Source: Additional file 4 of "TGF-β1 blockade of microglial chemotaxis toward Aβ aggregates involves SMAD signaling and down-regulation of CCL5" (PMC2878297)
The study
The authors use cultured BV-2 cells, a mouse microglial line, to ask whether the signalling protein TGF-β1 affects how microglia move and distribute themselves when aggregates of beta-amyloid (Aβ) are present. They use time-lapse recording, cell tracking, transwell assays and chemokine measurements.

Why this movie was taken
It is the combined-treatment condition in a set of four recordings (control, Aβ alone, TGF-β1 alone, TGF-β1 plus Aβ). According to the methods, cells were pretreated with 10 ng/ml TGF-β1 for 1 h, then aggregated Aβ carrying the fluorescent label FAM was added. The single panel appears to overlay a transmitted-light view of the cells (grey, bright-edged) with green fluorescence, which reports FAM-labelled Aβ. The tracking methods imply about 3 min between recorded frames; the file contains many repeated frames, so its exact time span is unsure. No clock or scale bar is visible in the frames shown.

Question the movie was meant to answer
How do TGF-β1-pretreated microglial cells move and arrange themselves over time in relation to the labelled Aβ?

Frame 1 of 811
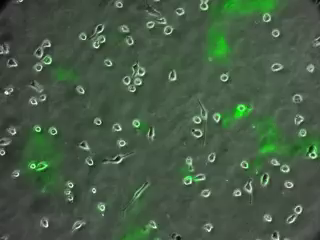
BV-2 cells are mouse microglia-like cells that crawl by pushing out actin-rich protrusions, adhering and retracting their rear. Microglia are known to sense Aβ through surface receptors, engulf it and release chemokines that can recruit other microglia. TGF-β1 signals through its receptors and Smad proteins, usually over hours by changing transcription, and generally dampens inflammatory activation. The experiment asks whether an hour of TGF-β1 before Aβ arrives changes where these cells go.

At this starting point the cells are scattered singly or in small groups of two to five, with no large gathering around the peptide. Most are compact and rounded, with the bright rims of thick or loosely spread cells, while a few are bipolar, with long thin processes that suggest adhesion and perhaps migration. FAM-Aβ lies in uneven patches, and the biggest deposits have few cells on them. Their blurred outlines suggest aggregates partly above or below the focal plane, perhaps not all settled. Several cells already carry FAM signal at their edges or sit within a patch, so contact or binding has probably begun, although overlap in this view cannot prove uptake. One frame cannot show movement; the test is whether cells now converge on these deposits or stay dispersed.

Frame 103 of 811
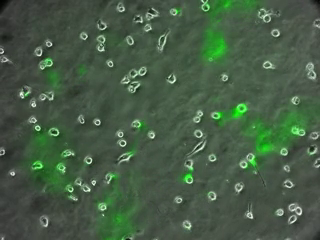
The microglia are crawling actively and meeting Aβ one by one, with no mass convergence yet. Below the right-hand deposits, an elongated cell spreads, moves up to a faint FAM-Aβ patch and rounds there, trailing a long thin process, while the diffuse signal becomes concentrated beside its body. A round cell lower in the centre likewise ends with a compact bright deposit where a looser streak had been. These cells are probably binding peptide and pulling it in through actin-driven contacts, as phagocytes do, but uptake remains unproven.

Two other cells enter the right-hand deposit, and one gains FAM signal. Another moves away from the deposits, its tail stretching and then shortening as its rear detaches, so travel is not uniformly toward Aβ. Cells already holding bright peptide stay nearly in place, perhaps anchored by it. The large upper deposit still attracts few cells, while the lower patch spreads and shifts, supporting the idea that some aggregates are loose. Chemotaxis and chance encounter both remain possible.

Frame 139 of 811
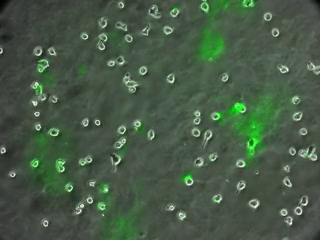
The microglia are now reshaping the Aβ as well as finding it. The cell with the long trailing process creeps into the right-hand deposit while its tail stays stuck at the tip. The tail then disappears quickly, most likely because its rear adhesion gave way, and the cell spreads within dense FAM-Aβ. Meanwhile the deposit's far side thins and draws inward, with streaks converging toward this cell. Actin-myosin pulling on a loosely linked aggregate would explain this, though drift of unattached peptide could contribute.

A cell previously overlapping that far side loses most of its signal as the patch withdraws, so its earlier gain was probably overlap or weak contact, not stable uptake. On the left, a small patch shrinks as signal appears along neighbouring cells, consistent with binding and gathering.

Cells away from peptide keep changing shape and partners. One FAM-marked cell reaches the top deposit, but its main mass remains nearly empty, so recruitment is still local rather than a field-wide convergence.

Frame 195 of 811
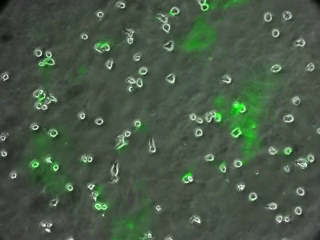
The microglia are sweeping up small Aβ clumps, while large deposits still draw few cells. In the upper left, a diffuse patch dwindles as FAM signal concentrates on a pair of touching cells. Near the right edge, a faint patch appears, probably floating in, then shrinks until a cell there carries the signal. Not all binding is firm: below the right-hand deposit, one cell loses its FAM while its neighbour gains some, suggesting loosely held surface peptide.

The cell inside that deposit keeps crawling, turns sideways, releases its trailing fibres quickly and emerges at the edge of the dense strand, leaving most peptide behind. Aβ there neither traps it nor is cleared. The top deposit shifts and changes shape without cells on it, so drift deserves more weight than my earlier pulling explanation allowed.

Local gathering is growing: a previously elongated cell joins the FAM-bearing group beside the right-hand deposit, and cells draw closer around peptide on the left. Released chemokines could contribute, but random contact followed by adhesion also fits.

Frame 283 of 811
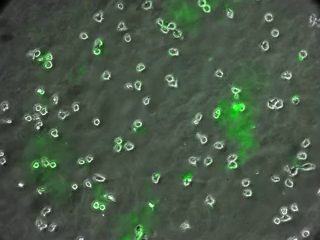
The microglia now split by contact rather than converging: most cells holding bright Aβ stay nearly in place, including the pair at the right-hand deposit's core, while unlabelled cells roam. Firm adhesion to peptide, perhaps with engulfment, would slow them.

Holding is not always lasting. The right-edge cell that I thought had gathered a patch crawls off without it, and neighbours then pick up some FAM. Below the right-hand strand, another cell leaves along a thin FAM band that ends up beside the cells at the strand's tip, as sticky surface peptide would. The cell that emerged at the strand's edge departs with little signal as another enters from the right.

The bottom deposit now has visitors: one or two FAM-rimmed cells crawl over its lower part, without clearing it. My claim of growing gatherings was premature: the groups on the left and beside the right-hand deposit loosen. The top deposit jumps quickly, then holds still, suggesting drift, and several cells collect at its border. Stop-on-contact explains this without requiring long-range chemotaxis.

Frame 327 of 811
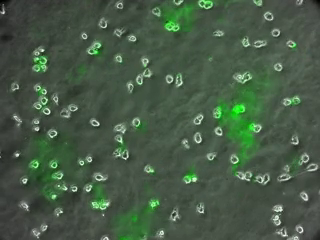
The microglia can pull Aβ as well as collect it. At the lower tip of the right-hand strand, one cell of a touching pair crawls outward and a thin FAM band stretches between them. When it doubles back to the other side, the band swings with it. Motion tied to the cell argues for mechanical pulling through adhesive contacts, so I was too quick to favour drift, at least here.

An unlabelled cell leaves its partner to the right, enters the deposit, spreads and becomes rimmed with FAM. A compact bright lump then forms at its side, where a small speck already lay. That fits active gathering, though the lump sits at the edge and is not clearly internalized.

Two cells at the top deposit's border acquire bright FAM rims, and a second cell joins the lower-centre clump. Attachment remains selective: the cell on the bottom deposit leaves most peptide behind. Local accumulation is increasing again, but many cells still roam unlabelled.

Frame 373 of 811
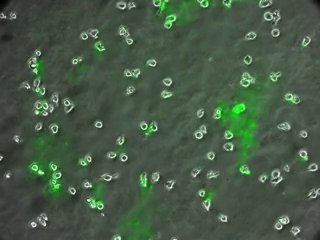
The microglia are now hauling Aβ across the dish, so my idea that holding peptide anchors them needs softening. A FAM-bearing cell at the bottom deposit crawls upward, elongating on the way, and a FAM band stretches from the deposit behind it. The lower-centre pair also travels, with its clump following at its rear. Surface adhesion combined with actin-driven crawling would explain both cases; drift alone would hardly keep matching the cells' paths.

The cell I credited with gathering a lump in the right-hand deposit crawls out nearly unlabelled, so that peptide was not stably taken up. Another cell enters from the left, gains a FAM rim and stalls, while the cell at the strand's tip keeps its signal. To the left of this deposit, two cells meet around a faint patch that becomes compact between them.

Aβ is therefore being redistributed in small pieces. The large deposits remain sparsely occupied and unlabelled cells still wander, so long-range recruitment remains unsupported.

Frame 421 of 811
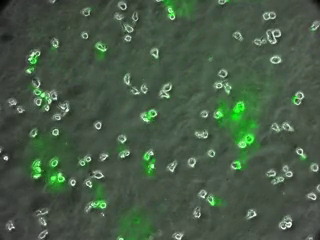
The microglia are breaking Aβ into cell-held pieces. The band pulled from the bottom deposit quickly parts from it, leaving a fragment with the cells above. One cell moves down off this fragment with little signal, but by the end two FAM-bearing cells share it. This fits adhesive pulling until a weakly linked aggregate tears, and the bottom deposit itself stays almost empty.

Two neighbouring cells, one unlabelled, crawl together into the lower right-hand strand. One soon acquires a bright FAM rim, and both then stay nearly in place while the strand around and below them thins. Contact probably switched them from roaming to holding. A rim suggests surface binding, though internalized peptide could add to it.

On the upper left, the diffuse patch gives way to signal on clustered cells, strengthening the case for local gathering. Many unlabelled cells still roam among the deposits, so the growing occupancy of the right-hand deposit does not require long-range chemotaxis.

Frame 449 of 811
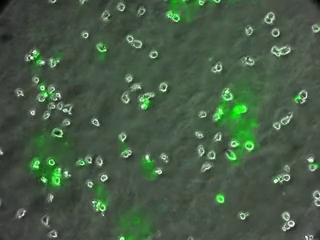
The microglia are both consolidating Aβ and losing hold of it. The clearest gathering is in the clump that was hauled from the lower centre and now lies well below the right-hand deposit. One cell there keeps its loose FAM-Aβ patch as it turns and crawls; the patch changes sides, then compacts until the signal nearly matches the cell's outline. Its unlabelled partner leaves early, so one cell alone can do this, probably by binding peptide and drawing it inward with actin. This is the strongest hint of engulfment so far, although a cell coated with peptide could look the same.

The fragment torn from the bottom deposit, now the clump at the lower centre, does the reverse: its FAM becomes diffuse as the two cells end at its edges with little signal. In the lower right-hand strand, one of two rimmed cells slides out and loses most of its FAM while its neighbour keeps it, so the holding I described was partly temporary.

A pair near the field's middle carries its peptide upward and is joined by unlabelled cells. Others loosely collect left of the strand, but this small grouping does not establish chemotaxis.

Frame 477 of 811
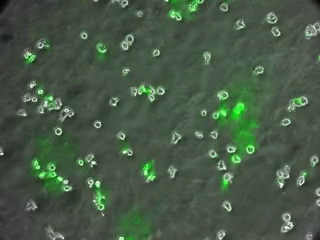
The microglia are regathering Aβ they had let go, and letting go of Aβ that looked secured. At the lower-centre clump, the two cells left at its edges move back in, and the loose FAM signal quickly tightens around them and then holds. My earlier reading of this as release was only a phase of it.

Below the right-hand deposit the opposite happens: the compact FAM-bearing cell elongates and crawls upward, and its peptide slips off the body to trail at its rear. That weakens my engulfment hint; much of this Aβ was probably stuck to the surface, where crawling carries it backward.

Near the field's middle, the pair's peptide ends up spread among several touching cells, although one neighbour wanders away. In the left deposit, a tight FAM-bearing knot breaks into a chain of separate marked cells. Cells with FAM rims now lie inside the top deposit, while the bottom one stays nearly empty and unchanged. Recruitment is therefore still uneven, fitting adhesion on contact.

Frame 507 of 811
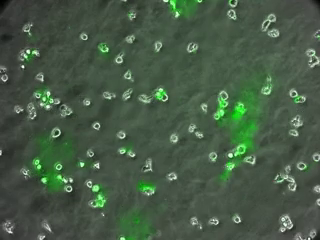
The microglia are gathering around small Aβ pieces that pass between them, while ownership keeps changing. At the lower-centre clump, the peptide first spreads as cells pull apart, one of them meeting an unlabelled passer-by. By the end a single cell at its lower edge travels downward with the FAM-Aβ trailing behind, so the tight hold I described was again only a phase.

Below the right-hand deposit, the cell dragging peptide at its rear crawls up to the strand's tip, where its trail nearly joins the strand. A neighbour there slides out and loses most of its FAM rim. Surface adhesion and traction explain such carrying and shedding better than stable engulfment.

Near the field's middle, cells draw into a tight rosette and the peptide compacts, then an unlabelled cell peels away, trailing a thin process. The upper-left group also tightens around its FAM. Shared peptide may hold these groups together, perhaps with local chemokines, but the bottom deposit remains almost uncolonized.

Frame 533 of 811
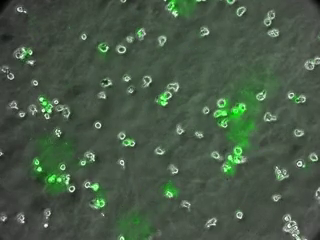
The microglia are hauling Aβ between groups and gathering small patches, still without emptying the big deposits. From the core of the right-hand deposit, one FAM-marked cell stretches toward the group on its left, with a brief band of peptide linking it to the core, and ends beneath that group still labelled. Between the left and right deposits, a loose patch between two cells disappears as both acquire bright signal and touch, the pattern expected from binding and drawing peptide inward.

The lower-centre cell keeps travelling with its trailing FAM. The signal briefly matches its outline, then forms a diffuse halo again, so that match probably reflected surface peptide shifting over the cell rather than uptake.

Far from any visible deposit, in the lower corner of the field beyond the right-hand strand, a small cluster grows to about eight touching cells that carry almost no FAM. Microglia here can therefore group without visible peptide, probably by adhering after meeting, so clustering near Aβ is not by itself evidence of attraction to it.

At the right-hand deposit's upper edge, an unlabelled cell stretches slowly, then shortens abruptly, presumably when one end detached. The bottom deposit stays nearly empty, so redistribution remains local and contact-based.

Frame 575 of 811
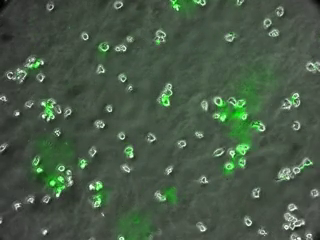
The microglia keep trading Aβ between binding and release. At the strand's lower tip, the cells first tighten into a compact FAM-bearing knot. It then pulls apart as one cell slips out below with little signal and the others separate, dividing the peptide among them. The tightening I described was thus another transient phase, and cohesion there probably depends on weak, reversible contacts.

The lower-centre carrier also loses its load. Another cell meets it, the cells stretch apart around the patch, and the FAM ends as a loose deposit with a mostly unlabelled cell alongside. That argues against this peptide having been internalized.

Capture continues elsewhere: an unlabelled cell crawls down the right-hand deposit's far side, gains FAM where it touches and elongates. Near the right edge, a cell group extends into a chain with FAM along its outer end, while unlabelled cells join the upper-left group. The bottom deposit remains nearly empty, so local contact still explains the redistribution better than long-range attraction.

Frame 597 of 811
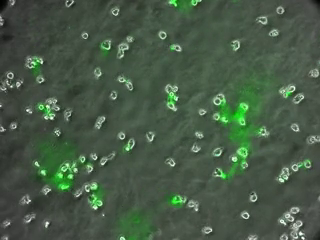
The microglia are recapturing Aβ and drawing it out into strands as they crawl. The lower-centre cell, which I described as having lost its load, slides beneath the loose FAM patch and comes out on the other side, while the signal condenses into a bright clump against it. That release was temporary, and adhesion followed by actin-driven pulling probably gathered the peptide, although it still lies largely beside the cell. An unlabelled cell arrives next to it, possibly by chance.

At the strand's lower tip, a FAM-coated cell crawls outward and then turns left. Its coat collects at its rear and stretches into a band leading back to the strand, so the cell is pulling surface-bound peptide. Near the top, one cell of a pair leaves with a small piece at its trailing end.

On the right-hand deposit's far side, the elongated cell stretches further, then shortens quickly and ends with little FAM, so its capture was weak. The bottom deposit still attracts almost no cells.

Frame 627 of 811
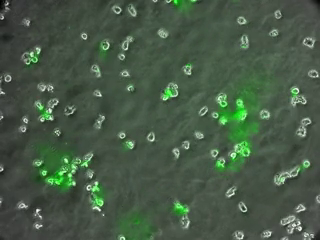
The microglia are still handling Aβ through reversible contacts, and the strand's lower tip shows this best. The cell pulling a band outward first loses its FAM coat while the band dims and stays behind. It then turns back, regains FAM where it touches the band and moves toward the strand, leaving the band shorter and broader. Surface peptide probably slipped off under traction and was picked up again on contact.

Higher on the strand, a neighbouring cell crawls up and packs against the FAM-rimmed cell, forming a tight labelled cluster. Shared sticky peptide could hold them together, though cell-cell adhesion or local chemokines might help. The weakly labelled cell on the deposit's far side stretches and crawls off unlabelled, but stays nearby.

In the upper left, the loose FAM tail disappears as signal gathers on the group. At the lower centre, the newly arrived cell moves against the clump, so the peptide lies between two cells. The original cell holds a clear FAM rim for a while before the signal spreads over the clump again, whereas the newcomer stays almost unlabelled; sharing a clump does not ensure binding. The bottom deposit is still almost empty, giving no support for long-range attraction.

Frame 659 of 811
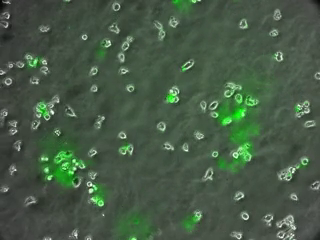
The microglia keep holding and dropping Aβ, and the strand's lower tip again ends in release. The cell I last described as regaining FAM there first contracts into a bright, compact knot, then slides through the band and out below unlabelled. It crawls off as a faint, loose band stays behind, so that recapture was surface contact rather than lasting uptake.

On the deposit's far side, the cell that had left unlabelled returns and gains a FAM rim, while two cells at the upper left edge move along the border and lose theirs. At the lower-centre clump, the peptide lengthens between the two cells flanking it; the lower one leaves with almost no FAM, and the loose patch remains trailing from the upper one. Both probably pulled on it through surface contacts, and only one kept hold.

In the left deposit, cells pack closer over dense FAM, and the group above it also tightens, but the upper-left group loosens around its peptide. Shared sticky Aβ probably aids such clustering without making it permanent. The bottom deposit remains almost uncolonized.

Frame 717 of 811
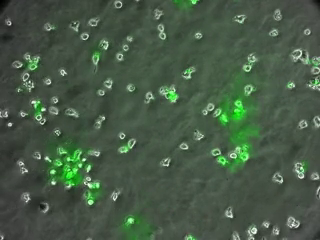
The microglia are now dividing the left deposit into cell-sized portions. Cells packed over it shift and spread apart, and the dense FAM-Aβ patch becomes broken up among many labelled cells, while several bright, rounded cells at its margin barely move. Binding and local gathering would explain this, perhaps with uptake. My picture of sparsely occupied large deposits no longer fits here.

The bottom deposit, nearly empty since its early visitors left, holds a cell again: one enters from below, already FAM-marked, follows the border and stays with strong signal. A single arrival does not establish chemotaxis.

At the right-hand strand's tip, a cell, probably the one that left unlabelled, returns to the faint band, quickly gains compact FAM and then holds it. Near the top, an unlabelled cell reaches a loose patch and elongates as the signal concentrates on it. The lower-centre cell stays attached to its clump as both shift out of view, with the peptide at first leading rather than trailing, so this movement need not be hauling. The nearly unlabelled cluster beyond the right-hand strand breaks into smaller groups, and unlabelled cells along the right-hand deposit's upper border disperse, so retention still seems to depend on firm contact.

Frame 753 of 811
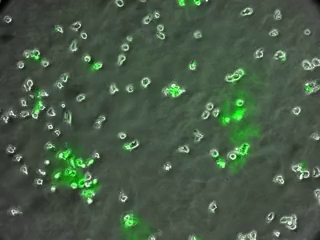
The microglia are still breaking up the left Aβ deposit, now shifting its labelled cells toward the smaller cluster below it. The brightest FAM patch fades as cells crawl over it, and by the end labelled cells nearly bridge the gap to that cluster. Binding and traction probably drive this, while a cell leaving the deposit's top with little signal shows that contact remains reversible. Above it, two FAM-bearing groups become linked by a band of peptide, and unlabelled cells collect alongside. An unlabelled neighbour stretches into a long, thin shape without holding Aβ.

At the bottom deposit, the resident cell shifts along the border, and a second cell enters from below already carrying FAM and crawls up to it. The two then sit together, strongly labelled, so the pair formed by arrival rather than by division. In the right-hand deposit, a cell enters the upper core but backs out largely unlabelled and joins a pair, whereas labelled core cells stay. Retention still depends on local contact, with no field-wide convergence.

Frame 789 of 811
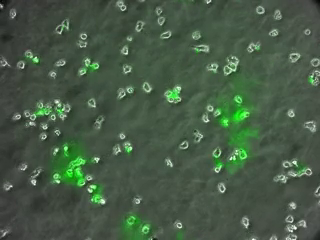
The microglia around the left deposit are now packing together, so the break-up I described was another reversible phase. Its FAM-bearing cells draw into a tight core, while the bridge toward the lower cluster holds and then opens into a gap.

Just above, unlabelled cells arrive from several sides, probably including the elongated neighbour, and two peptide-bearing groups condense into one crowd. Many newcomers surround the Aβ without becoming strongly labelled, which makes local chemokines more plausible than before, though cell-cell adhesion after chance meetings also fits. The mid-field group tightens into a rosette around its peptide. Yet several unlabelled cells also clump at the right-hand deposit's faint upper fringe, so visible labelling is not required for grouping.

At the bottom deposit, the two labelled cells separate but both keep their FAM rims. Near the top, a cell crawls off with peptide at its trailing end. The top deposit vanishes abruptly, more likely by leaving view than by digestion.

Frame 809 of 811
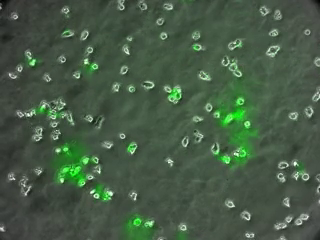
The microglia end the recording still exchanging peptide and partners. The left deposit's core stays occupied but loosens, as a FAM-rimmed cell eases outward and separate cell outlines reappear. In the crowd above, one cell elongates at the edge while others pair up below, so the packing I described was again a phase. The unlabelled clump at the right-hand deposit's upper fringe quickly stretches into a looser chain, weakening the case for a sustained local attractant.

Beside the left deposit, one cell loses its unlabelled partner as its edge-held FAM spreads until it matches the cell's outline. That could be uptake or a surface coat. Near the top, peptide also comes to coincide with one rounded cell. Yet a cell leaves the right-hand core weakly labelled, and one bottom-deposit cell loses much of its rim.

The mid-field rosette holds. Overall, the cells form local, renewable gatherings around Aβ while many keep roaming. In the study's Aβ-alone recording, by contrast, most cells end in compact, FAM-bearing clusters; TGF-β1 restraining such gathering would fit, though the two fields also began with different Aβ distributions.

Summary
BV-2 microglia crawl by protruding, adhering and retracting the rear; contact with sticky Aβ interrupts this cycle. At frame 1 the cells are scattered and the large FAM-Aβ deposits hold few of them. Up to about frame 283, cells meet peptide singly, collect some small patches and often lose them again, while unlabelled cells roam. From about 327 to 597 they also move the peptide: bands stretch behind crawling cells, a fragment parts from the bottom deposit (by 421), and clumps travel with their carriers. This fits actin-driven traction through surface adhesion, although some deposits also drift. By 627 labelled cells crowd the left deposit and a mid-field group surrounds its peptide; yet a cluster of about eight cells also forms with almost no FAM (by 533) and later splits. Gatherings tighten and loosen repeatedly. The bottom deposit has one or two early visitors (about 201-302), then stays nearly empty until labelled cells enter from about 677. By 809 Aβ-associated clusters coexist with many free cells. FAM-marked cells rise from about 15% to 27% of those detected, while the area covered by signal stays similar, so peptide is redistributed with no evident overall clearance. Each image fills about three file frames; if images were 3 min apart, the movie spans about 13.5 h.

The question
The movie answers this largely. TGF-β1-pretreated cells remain motile and become unevenly gathered around Aβ: compare the dispersed cells of frame 1 with the occupied left deposit, mid-field rosette and right-hand deposit at 627 and 809. Cells often slow or stay where they hold peptide, but only modestly on average (bright cells shift a median 4.1 pixels per ten images, unlabelled cells 5.0), many leave it, and some carry it with them (373, 597). Unlabelled cells roam throughout, so there is no field-wide convergence. Crowding at 789 makes local chemoattraction plausible, yet chance contact plus adhesion explains most arrivals. The study's other recordings give context. With Aβ alone, most cells end in compact FAM-bearing clusters, and near neighbours rise from 0.9 to about 1.5 times the random expectation. Here the rise is only from 0.8 to 1.2; it is 0.6 to 0.9 in the control, and TGF-β1 alone stays near 0.85. Weaker, less stable gathering fits TGF-β1 restraining the response to Aβ. But each condition is one field, and in the Aβ-alone field nearly half the cells already carry FAM at the start, so peptide layout could contribute. Replicates with matched Aβ and cell density are needed, and no chemokine is reported here.

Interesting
1. Cells pull Aβ into bands and redistribute it (327, 373, 421, 597). Microglia might mechanically reshape deposits before clearing them. I am fairly confident of pulling, because bands follow cell paths. Blebbistatin or integrin blockade, with cell-free deposits to measure drift, would test it.

2. Cell-held FAM often slips rearward or is left behind (477, 575, 659), so much binding is probably superficial. Confidence is moderate: conventional dyes do not readily separate adherent from internalized particles, and their fluorescence can be quenched in acidic phagosomes [PMC8372545], so real uptake could be missed. Trypan blue quenching, a pH-insensitive label and confocal sections would separate surface from internal peptide.

3. Deposits differ in colonization: the left one becomes crowded by 627, while the bottom one has a few early visitors, is nearly empty from about 314 to 660 and ends with two cells. Early occupants might recruit others, or aggregate height, density and nearby cell number might decide it. The nearly unlabelled cluster (533-659) shows that grouping alone need not mean attraction to Aβ. Confidence in the difference is high, in any cause low. Patterned Aβ spots at matched cell density, three-dimensional imaging and chemokine-receptor blockade could distinguish these.

